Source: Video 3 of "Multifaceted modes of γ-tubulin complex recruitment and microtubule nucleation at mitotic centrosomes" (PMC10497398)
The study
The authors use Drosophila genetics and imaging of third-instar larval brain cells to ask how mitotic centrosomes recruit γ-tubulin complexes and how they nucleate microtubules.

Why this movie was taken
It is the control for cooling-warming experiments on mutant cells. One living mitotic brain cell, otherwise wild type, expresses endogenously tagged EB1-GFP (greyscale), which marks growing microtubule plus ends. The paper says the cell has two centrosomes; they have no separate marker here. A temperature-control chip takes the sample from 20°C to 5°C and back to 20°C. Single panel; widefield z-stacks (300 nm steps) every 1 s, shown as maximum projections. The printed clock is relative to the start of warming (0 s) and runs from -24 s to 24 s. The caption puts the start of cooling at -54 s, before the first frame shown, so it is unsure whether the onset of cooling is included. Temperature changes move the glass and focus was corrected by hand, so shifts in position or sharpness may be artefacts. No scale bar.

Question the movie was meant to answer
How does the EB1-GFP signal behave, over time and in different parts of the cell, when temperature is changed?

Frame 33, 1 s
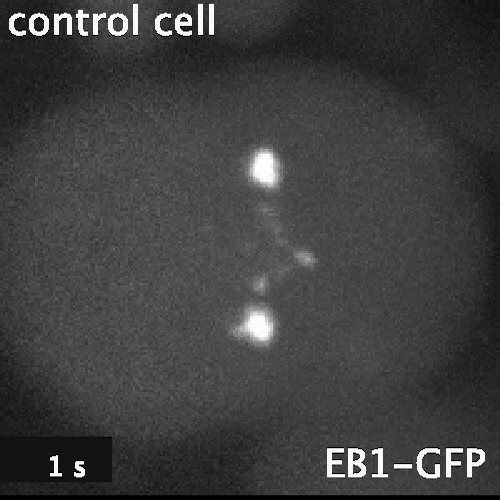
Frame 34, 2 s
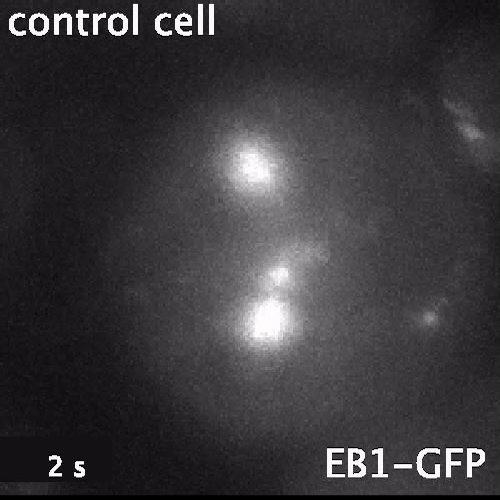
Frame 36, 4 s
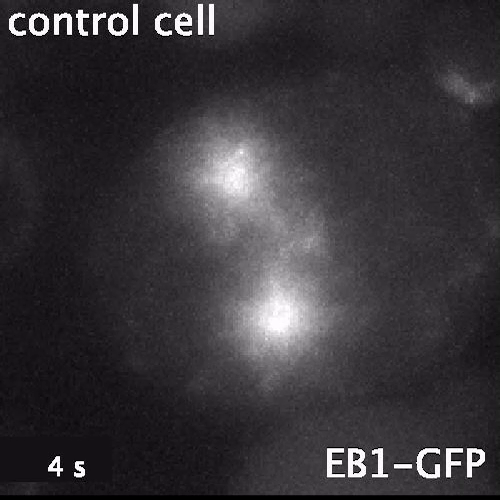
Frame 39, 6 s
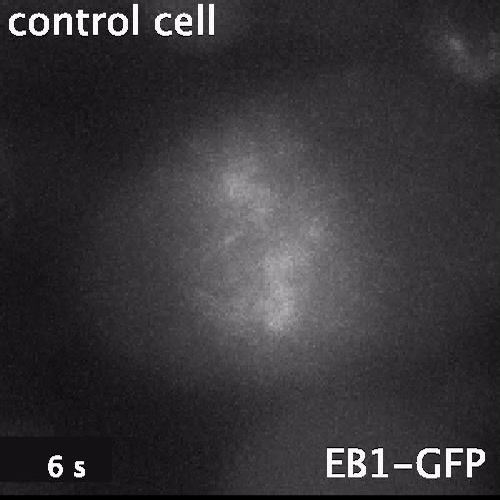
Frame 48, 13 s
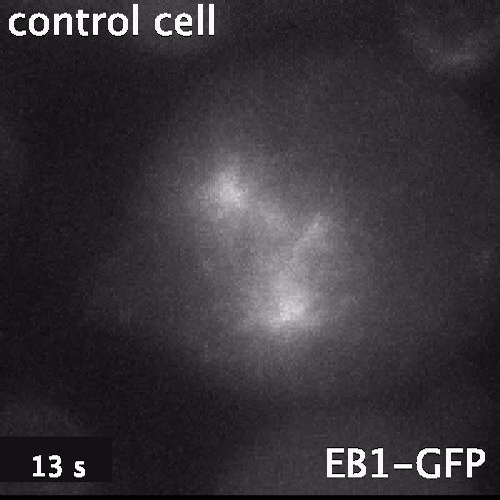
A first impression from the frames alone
The spindle returns as a bent, one-sided path, as if surviving fibres bowed when the poles moved together. Seen: at 1 s a thin chevron links the upper pole, a lateral apex and the lower pole. Its contour is by eye roughly 15% longer than the direct pole-to-pole line and nearer to the pre-cold spindle length than that line is. Later bridges bow to the same side through 24 s, while the opposite side, which held part of the equatorial EB1 band before cooling, stays nearly empty. Inference: if some cold-resistant fibres kept their length while interpolar microtubules were lost and the poles approached, they would buckle sideways and then guide regrowth. Two fibres meeting at an off-axis chromosome would look similar. The notes mention lopsidedness but not contour length or a mechanical cause.

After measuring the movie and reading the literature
Spindle regrows bent after cold; buckling only hinted
In one chilled and rewarmed fly brain cell the spindle comes back bowed to one side through growth sites between the poles, and in a second normal cell one spindle fibre is seen bowing outward during cooling, but whether that bowing causes the lopsided regrowth is untested.

Stated first: the decisive tests (tubulin and DNA together, depth, more cells, fibre cutting) cannot be run from these movies. The observation rests on one cell.

Seen in that cell (V3): one second after warming begins, compact EB1 spots lie between the poles, one about 45 px off the pole line, with faint legs. The chevron is 16-23% longer than the direct line, but that frame has a spread-out cell outline and may be sheared, and whether the best path runs through the apex depends on smoothing. The later bow is sounder: all 16 late frames measured bow to the same side, 28±6 px against 15±3 before cold. The opposite side is dimmer, not empty.

The reader proposed fibres that kept their length and buckled. In V3 this fails in its full form: contour is 184-195 px at 1 s, below the pre-cold 220, and falls to 153 and 139 as the poles close in. I first judged the idea unsupported. A further test in the control Jupiter movie (V1) changed that. During cooling, one spindle fibre bows outward and kinks near its middle while the pole distance drops 11% and its projected contour only 3% (frames 14-17; peak positions agree). This is what buckling would look like. It is also one of two fibres in one cell: the other stayed near the axis and shortened, part of the earlier shift was shared by both fibres, and a spindle turning about its long axis could mimic bowing. The bowed fibre then fades. After warming V1 is mildly brighter on the same side, a bias that was partly there before. The mutant EB1 cell regrows on both sides.

So a middle reading is best. Off-axis sites restart growth: they are about 4 µm from the poles, too far for polar growth in 1-2 s (inference). They may be kinetochores, chromatin, or stubs, since cooling lasted only 54 s and control centrosomes keep about a fifth of their signal then, some for minutes. Earlier bowing may have carried them aside, or the chromosomes may simply lie off the line, as in 1 of 3 wild-type cells in Fig. 3C. Neither is tested in V3.

Fig. 3I prints the early frames without comment on the spots. Chromatin regrowth after cold is known from embryos and S2 cells. What remains new is small: geometry in two control cells, with an unproven link.

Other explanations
1. Reader's full form: fibres kept FULL length through the cold and guided regrowth. About 7%. For: V1 bowing while cooling; centrosomal polymer often survives (Fig. S2A). Against: V3 contour is already 11-16% short at 1 s and falls to 139 px; V1's fibre is broken up or faint by the end of cold; the line surviving in a Fig. 4C control cell is straight.
2. Motion during the z-stack bends frame 33: likely contributes to the sharp chevron, about 8% as whole cause; does not explain frames 43-61.
3. Tilt or roll. About 10%. Tilt can account for part of the pole-distance loss and roll of an uneven spindle could make one side brighter; no depth data.
4. Residual polymer absent, pure new nucleation at kinetochores: allowed within A or B; EB1 cannot tell it from stubs.
Tests the claim needs and that cannot be run here: tubulin with DNA in the same cell, 3-D stacks, more EB1 control cells, fibre cutting.

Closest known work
PMC3898610 (opened, passages), nearest: live cold treatment of Drosophila embryos with EB1-GFP; regrowth at centrosomes and around chromatin. Same assay and marker. Differs: embryo; no off-axis or bowing geometry in the passages read.
PMC9323100 (opened, passages): S2 cells after cold, kinetochore-associated regrowth by 20-30 s beside asters. Differs: fixed, no geometry.
PMC4728446 (opened, passages): compressed bridging fibres and k-fibres modelled as rods that may buckle, mammalian. Same mechanics; no cold or regrowth.
PMC10348741, PMC6533735: abstracts only.
Left as new: 1 control cell with off-axis mid-cell EB1 sites at 1 s, and 1 fibre in 1 other control cell bowing during cooling at nearly constant projected length.

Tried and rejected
Search for a residual line in averaged end-of-cold V3 frames: none seen. An injected line of 2 grey levels would stand out (1.22 against a null 99.5th percentile of 0.69), but the same straight template scored -3.7 on frame 33, where legs are visible, so the template fails its real positive case and the blank result is not counted; EB1 also does not mark non-growing polymer. Straight-leg mirror test in frame 33: uninformative, mirrored lower leg passes the node. Raw ridge contour ratios: noisy, replaced by a check. Cell area by threshold: confounded by neighbours. V1 frames 11-12: lower pole mis-picked, dropped; V1 paths after frame 18 are weak and wander.

